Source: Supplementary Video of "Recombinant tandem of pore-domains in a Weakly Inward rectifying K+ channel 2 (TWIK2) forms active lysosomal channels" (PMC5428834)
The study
The authors express TWIK2, a two-pore domain potassium channel, in cultured cells and Xenopus oocytes, and study where the channel protein is located, which sequence signals control its trafficking, and what currents it produces.

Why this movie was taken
It is the live-cell part of the localization work. Cells on glass coverslips were transfected with rat TWIK2 fused to GFP (green). 24 h later Lysotracker (red, 20 nM), which stains the lumen of lysosomes, was added, and after 10 min cells were viewed on a Zeiss confocal microscope. Overlap of green and red appears yellow to orange. The cell is most likely MDCK (canine kidney epithelial), as in the matching still figure; the methods do not name the line for the movie. Single panel, 150 frames; no clock, scale bar or labels are visible in the frames seen, and the frame interval is not stated.

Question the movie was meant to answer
Where is the TWIK2-GFP signal relative to the Lysotracker signal in a living cell, and how do the labelled structures behave over time?

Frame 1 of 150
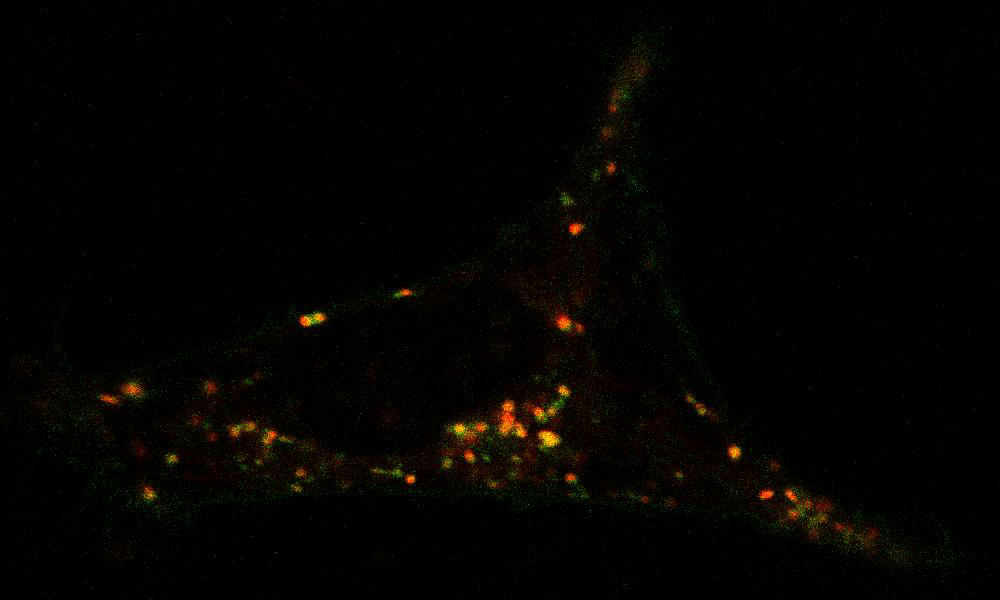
This transfected cell, probably MDCK, is sorting a potassium channel through its endolysosomal system. New membrane proteins leave the ER and Golgi and reach lysosomes either directly through endosomes or by way of the plasma membrane and endocytosis; sorting signals in their cytosolic tails help choose the route. TWIK2-GFP marks the channel in the membrane, while Lysotracker, a weak base, collects in acidic lumens, so it can also report late endosomes. The movie asks whether the two share organelles and travel together.

At the start, most TWIK2-GFP already sits on Lysotracker-positive vesicles. They crowd beside a large signal-free area that is probably the nucleus, as lysosomes often do where microtubules converge, and others extend into the three tapering processes. The ratio varies: some vesicles carry mostly Lysotracker, while a few small or elongated ones carry mainly TWIK2-GFP and may be less acidic endosomes or transport carriers. Only faint GFP outlines the cell edge, so little channel appears to be at the surface, although one optical section cannot measure that. Some paired signals lie side by side, which could mean touching organelles or, if the channels were scanned in sequence, movement between scans. A single frame cannot show transport.

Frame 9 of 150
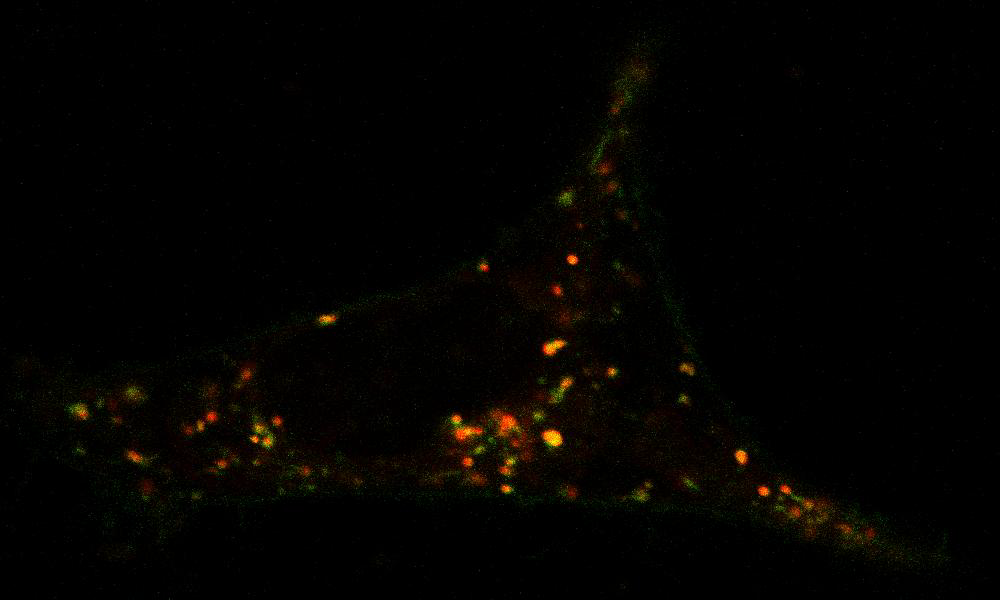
The cell is moving its TWIK2-containing acidic organelles, and the channel travels with the lumen. Vesicles carrying both TWIK2-GFP and Lysotracker shift along the cell edges and around the nucleus, most likely pulled along microtubules by kinesin and dynein, though no tracks are labelled. At the upper edge, a side-by-side pair draws out into a string toward the left process, leaving one compact body behind. Beside the nucleus, a vesicle briefly extends a Lysotracker-rich streak, and a separate round vesicle then lies above it. This could be tubulation and fission of a lysosome, or a close neighbour departing and smeared during the scan.

Beneath the nucleus, a thin rod rich in TWIK2-GFP and poor in Lysotracker keeps its place and length through frame 6, then shortens beside an acidic vesicle and is gone by frame 9. Scan smear would not persist in one place like this, so the rod is probably a tubular endosome or a tight row of small carriers.

Meanwhile the juxtanuclear cluster and its large, TWIK2-rich vesicle stay nearly in place, as expected for a confined or tethered pool. One nearly stationary edge pair keeps its signals offset over several frames, favouring touching compartments over scan delay there. The faint surface GFP shows no clear overall gain.

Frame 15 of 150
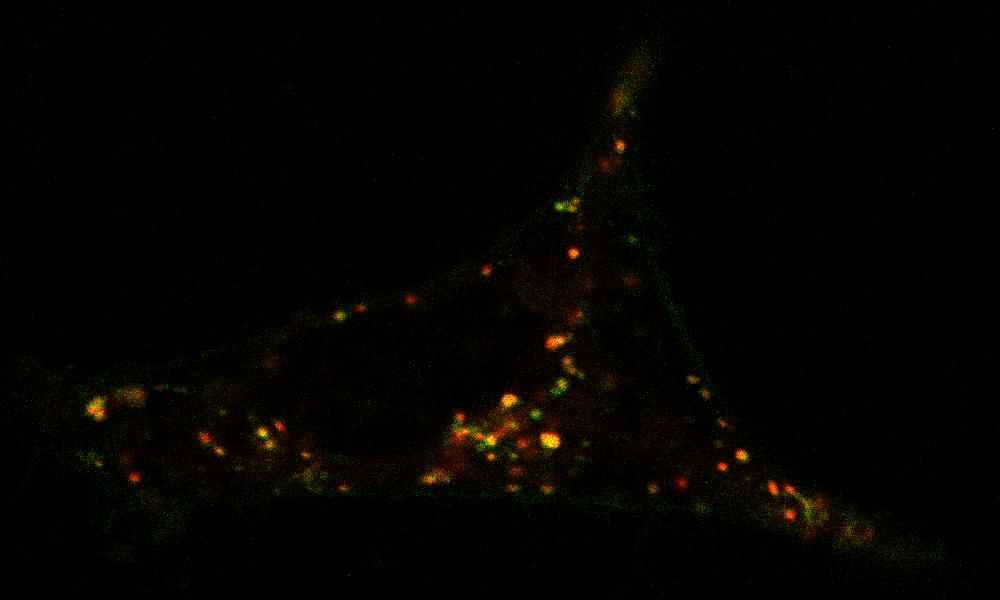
The cell is now separating acidic organelles that shared a position, and the parted bodies hold TWIK2 in unequal amounts. At the base of the right process, a TWIK2-positive vesicle lengthens, becomes two-lobed and parts from a neighbour that carries mostly Lysotracker. The gap then widens over several frames, so a scan delay alone cannot explain it. Fission could sort membrane channel away from lumen this way, but two lysosomes that had only touched could also drift apart. Along the upper edge, Lysotracker-rich bodies likewise appear beside a TWIK2-rich one, though some may have entered the focal plane.

In the right process, a thin thread rich in TWIK2-GFP and poor in Lysotracker links two acidic bodies. It holds its place through the whole interval while its outer end bends and another acidic vesicle comes up against its inner end. A passing vesicle smeared by the scan could not persist like this, so the thread is most likely a membrane tubule with little lumen, or a tight row of small carriers. The juxtanuclear cluster is less fixed than its large vesicle, which stays put: a bright double-labelled body becomes distinct at the nuclear side.

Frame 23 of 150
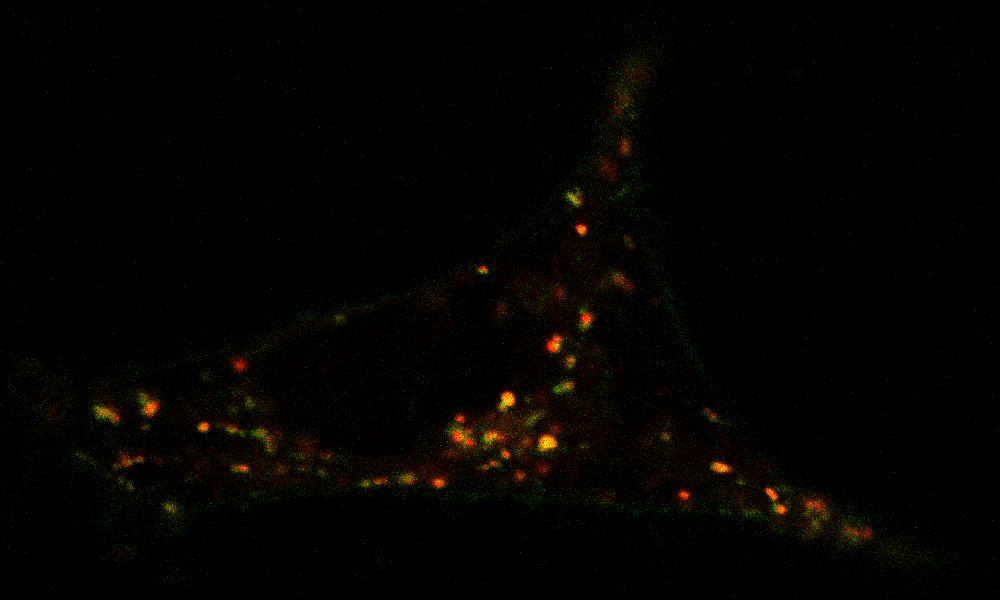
The cell's acidic organelles alternate between pauses and short runs in both directions, and they carry TWIK2 with them. One vesicle below the upper process sits still, stretches, then jumps outward within a few frames. Meanwhile, beneath the nucleus, a double-labelled body lengthens toward the juxtanuclear cluster and resolves into two. Vesicles now form a row through this narrow cytoplasm, and TWIK2-rich bodies also string out in the left process. Such files suggest shared microtubule tracks with kinesin and dynein, though tubulation of endolysosomal membrane could also draw them out.

At the base of the right process, the pair I saw separating comes back together and is replaced by one elongated double-labelled body, so that parting was probably reversible contact rather than permanent fission. They may have docked, fused or merely overlapped. The long-lived TWIK2 thread farther out shortens over about four frames and is lost among acidic bodies, as a retracting tubule would be. The large juxtanuclear vesicle stays put. Along the upper edge, Lysotracker-rich bodies vanish and a TWIK2-rich one dims, perhaps by leaving focus.

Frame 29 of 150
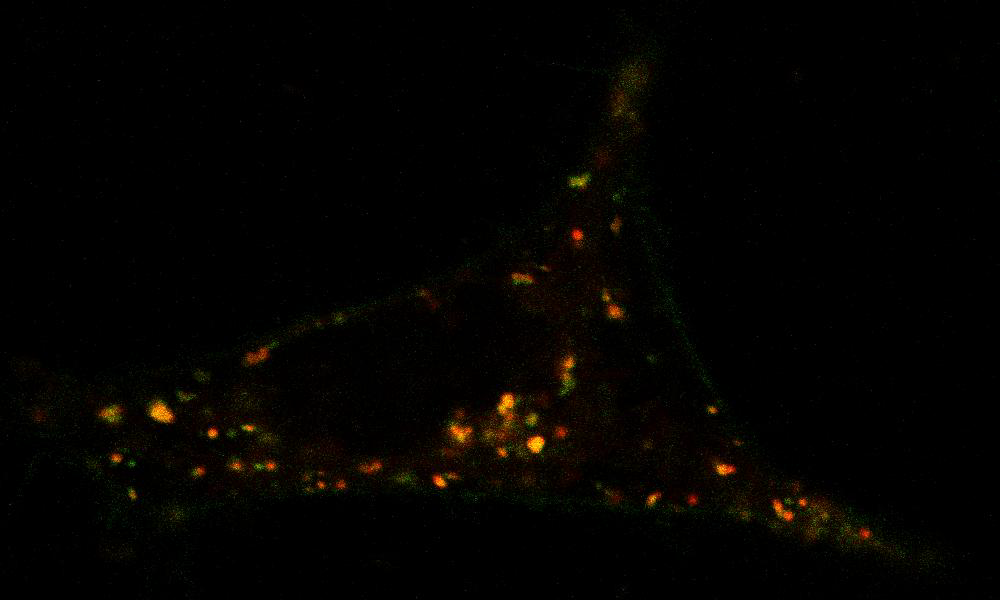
The cell is bringing scattered TWIK2-bearing organelles into contact without visibly mixing their contents. Between the juxtanuclear cluster and the upper process, a Lysotracker-rich vesicle and two smaller bodies richer in TWIK2 close up within about three frames. They then hold as one elongated group, with more acidic label toward the process and TWIK2-GFP toward the cluster. Full fusion should soon have evened out the lumenal dye, so docking or brief "kiss-and-run" contact is more likely, though simple overlap remains possible.

Another double-labelled vesicle leaves this row sideways, away from the nucleus, and then slows beside neighbours, consistent with a short motor-driven run. Near the upper edge a TWIK2-positive acidic body appears and then lengthens; it may have risen into focus. At the base of the right process the elongated body persists, so that association is lasting, while the large juxtanuclear vesicle creeps about half its own width toward the nuclear side, well short of a run. TWIK2 remains mainly on acidic organelles.

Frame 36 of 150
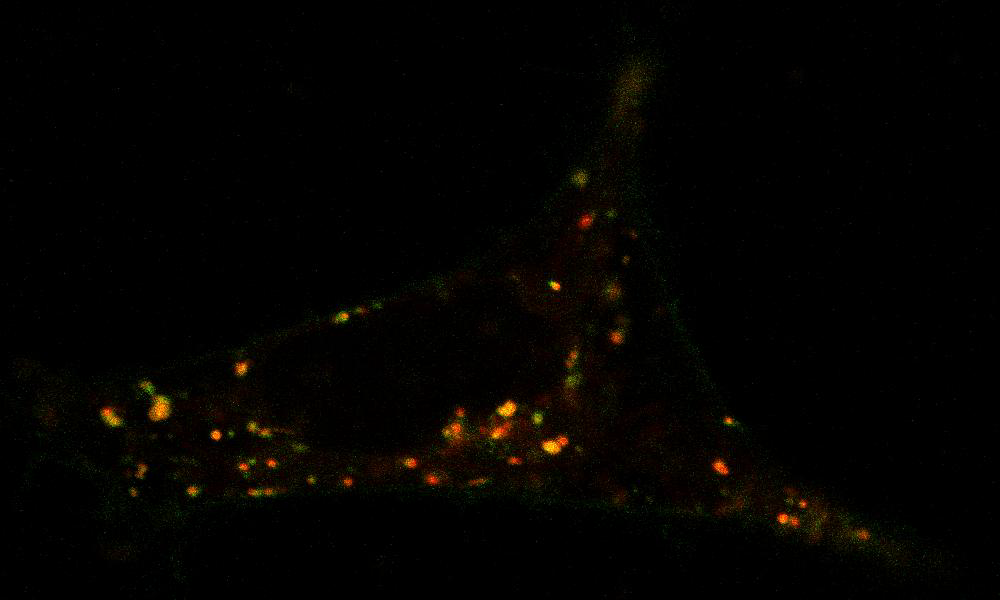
The cell now moves one of its larger lysosome-like organelles into contact with a neighbour. The big juxtanuclear vesicle travels nearly its own width toward a small Lysotracker-rich body, mostly within about five frames, and that body also shifts by more than half its partner's travel. Their centres close to half the starting separation and they touch by the end. The two stay distinct, so docking fits better than completed fusion. A move this short suggests a loosened tether or weak motor pull rather than a processive run.

The elongated group toward the upper process keeps Lysotracker and TWIK2-GFP at opposite ends, strengthening the case against lumenal mixing. Near the upper edge, the lengthened body becomes compact again while shifting toward that process, so stretching need not mean fission.

In the left process, a TWIK2-rich protrusion or small neighbour appears against the large vesicle and persists for several frames. It could be a membrane tubule, or one of the nearby TWIK2-rich endosomes arriving. Most TWIK2 still travels with acidic lumens.

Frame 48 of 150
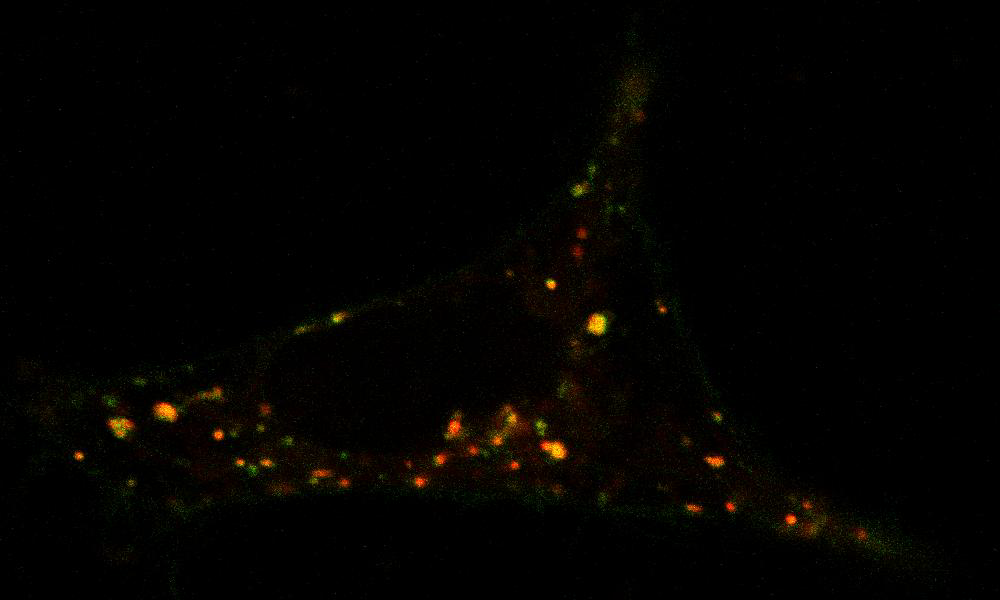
One of the cell's larger TWIK2-bearing organelles is exchanging partners. The small Lysotracker-rich neighbour beside the big juxtanuclear vesicle fades from its outer side, and another acidic body then meets it from the cluster side. The two close into one elongated body whose acidic end stays distinct from its TWIK2-rich end for several frames. The first neighbour may have fused, shifted around the vesicle or left focus, but the lasting polarity of the new pair still favours docking over full mixing.

Between the nucleus and the upper process, a large double-labelled body appears where only a faint haze lay shortly before. The cell could not plausibly build such an organelle that fast, so it probably rose into the optical section. The elongated group nearby dims and loosens, so I can no longer follow its docking.

One vesicle waits almost still at the right-hand cell edge, while TWIK2-rich material strings out from the large left-process vesicle, suggesting tubulation or aligned neighbours.

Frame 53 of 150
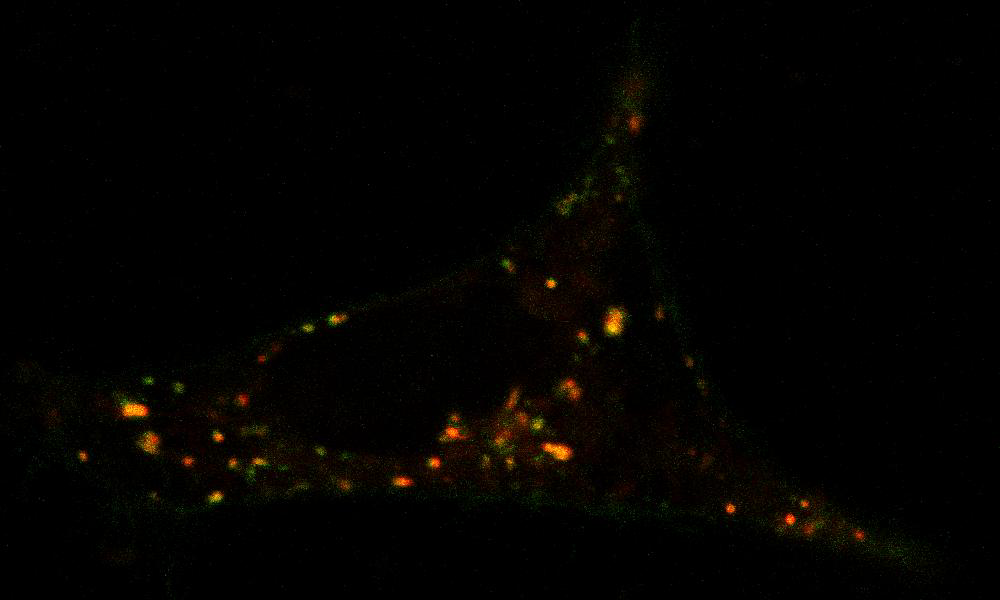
The cell sends its two largest left-process organelles past each other in opposite directions, so individual motors, not cytoplasmic flow or drift of the process, most likely move them. The upper one travels outward while the lower one moves toward the nucleus, mostly within two frames, then both slow. They pass closely but keep separate outlines and both labels, so TWIK2 moves with acidic lumens without visible fusion. The far end of the string I noted stays behind as the upper vesicle departs, then fades, which favours an aligned neighbour or a severed tubule over a lasting tether.

Between the nucleus and the upper process, the large body shifts away from the nucleus and becomes two-lobed, its acidic and TWIK2-rich parts unequal. That could be a second vesicle docking, or fission beginning. The juxtanuclear pair still keeps its acidic end distinct, further evidence against full mixing. At the base of the right process, a double-labelled body fades, perhaps leaving focus.

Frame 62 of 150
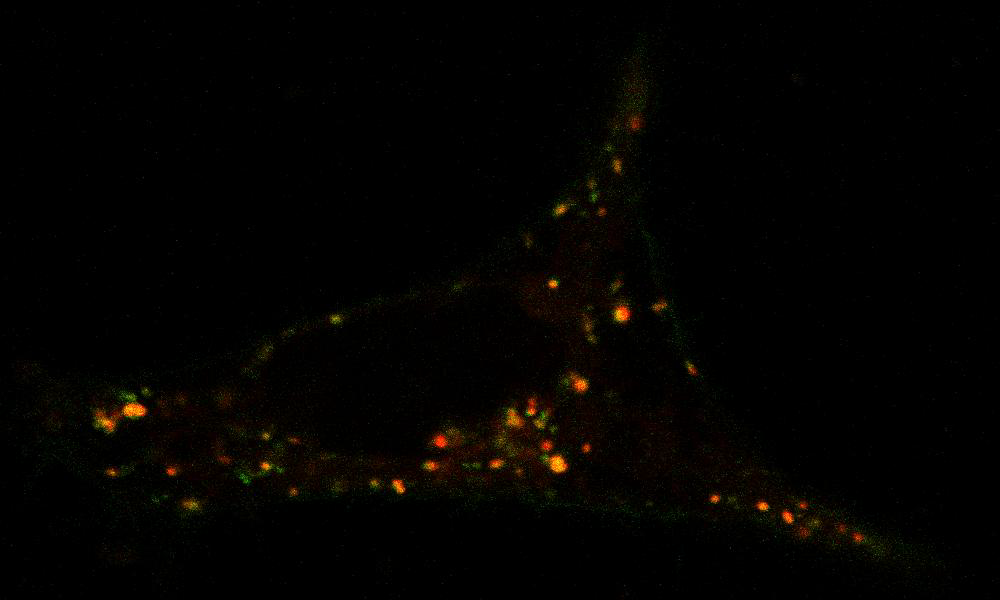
The cell breaks the long contact between its big juxtanuclear vesicle and the acidic partner, so that association was reversible. The Lysotracker-rich end first pinches apart, then stands clear and shifts upward into the cluster, while the large TWIK2-bearing body stays distinct. This fits docking or kiss-and-run better than full fusion, though fission could produce the same separation.

Toward the upper process, the two-lobed body instead becomes one smaller, rounder vesicle with a strong acidic signal and TWIK2 toward one side. Fusion is possible, but one lobe may have left focus. Short TWIK2-containing strings appear nearby, perhaps tubules or neighbouring endosomes.

In the left process, the lower vesicle apparently reverses, touches its nearly stationary neighbour and emerges on the outward side, as expected when opposing motors alternate. In the right process, a Lysotracker-rich body separates from another and moves inward within a few frames, probably driven by dynein. Transport continues both ways, with TWIK2 mainly on acidic organelles.

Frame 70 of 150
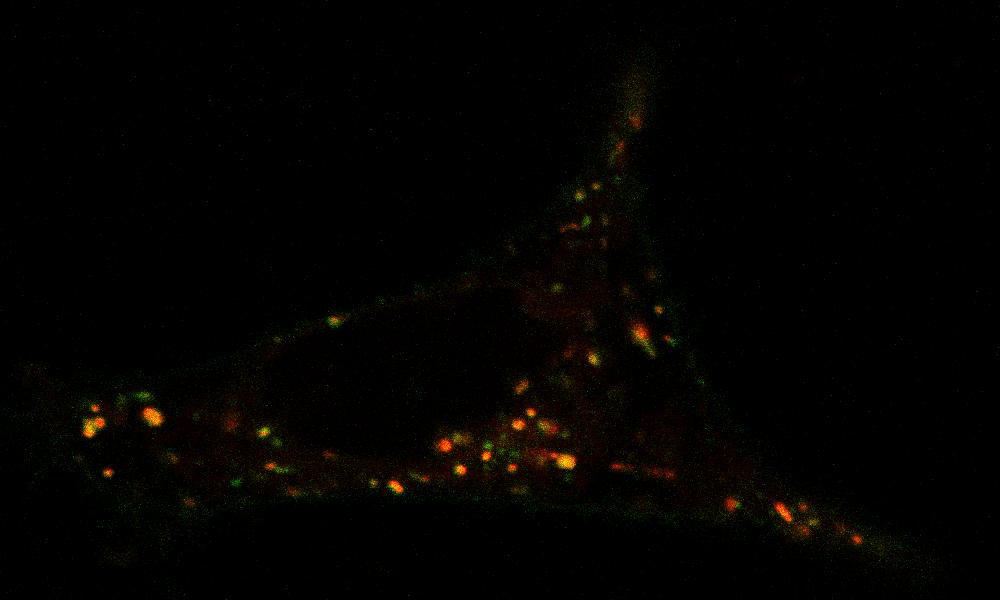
The cell draws some acidic organelles into tubule-like forms, and their lumen and TWIK2 do not spread along them equally. At the base of the right process, a Lysotracker-rich body creeps inward, lengthens, and becomes a thin streak aimed at the juxtanuclear cluster. TWIK2-GFP is barely detectable in it. This could be a lysosomal tubule pulled by dynein, but fast vesicles smeared during scanning could look similar.

Toward the upper process, the rounded vesicle shows the opposite pattern: as it shifts toward the cell edge, it extends a short TWIK2-rich tail on that leading side, as if a motor were drawing membrane ahead of it. The tail grows from a faint shoulder and keeps its position relative to the vesicle, so a membrane tubule or attached endosome is more likely than scan smear.

One nearby TWIK2-containing string compacts and moves steadily toward the cluster, behaving as a travelling organelle. The waiting edge vesicle now moves toward the upper process, while the two large left-process bodies move farther apart, so transport remains bidirectional.

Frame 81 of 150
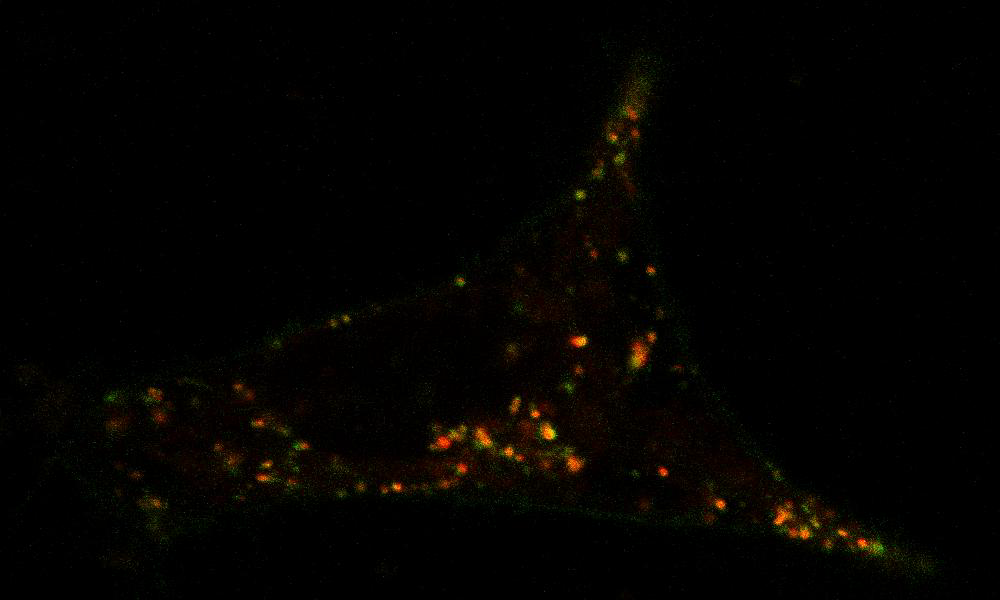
The cell is bringing acidic organelles to TWIK2-rich partners, and some of these pairings hold for several frames. The Lysotracker streak beside the juxtanuclear cluster breaks up: an acidic body stays near its outer end, while a small body appears beside the big TWIK2-bearing vesicle, touches it and then can no longer be resolved. Tubule fission followed by docking or fusion would explain this, but so would separate vesicles moving inward.

Toward the upper process, a Lysotracker-rich body meets a TWIK2-rich vesicle and the two close into one compact pair. The pair still looks polarized at the end, again favouring docking over full mixing. The TWIK2-rich tail I described shortens within a few frames, so it was short-lived or left focus.

The left-process vesicles slowly draw closer. Then both labels dim across the whole cell for about two frames and recover with different contents: the large left-process vesicles are gone and many smaller double-labelled bodies lie in all three processes. A loss and return shared by both labels everywhere is a focus shift, not sudden organelle formation. TWIK2 is mainly on acidic organelles in this newly seen population too.

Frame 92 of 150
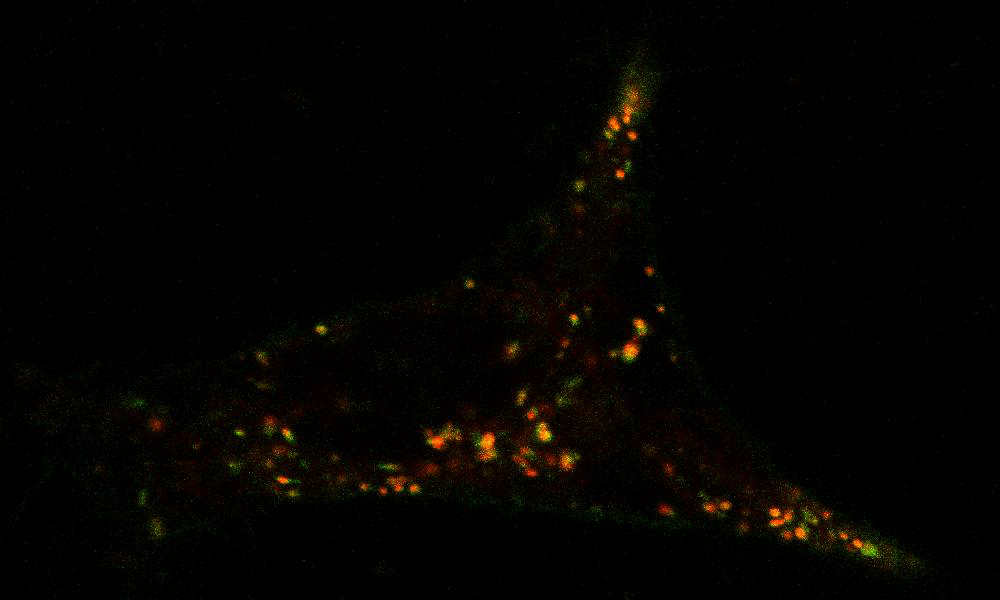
The cell undoes contacts between its acidic organelles, so TWIK2-bearing partners keep separate identities even after close association. Toward the upper process, the larger group first draws together, then lengthens and parts into two double-labelled bodies. A smaller polarized pair nearer the nucleus turns and splits, leaving a TWIK2-rich body with small Lysotracker-rich bodies trailing toward the cluster. Docking and release fit best, though fission or focus drift remains possible.

In the left process, TWIK2-containing strands stretch along the nuclear side of the cell edge within a few frames, then thin out, leaving compact vesicles. They could be short-lived endolysosomal tubules or vesicles running fast along a shared microtubule. Above the cluster, a TWIK2-rich body with little acidic label persists and lengthens, perhaps a less acidic endosome.

The smaller vesicles remain visible throughout, so the new optical section has held. In it, TWIK2 still sits mainly on acidic organelles.

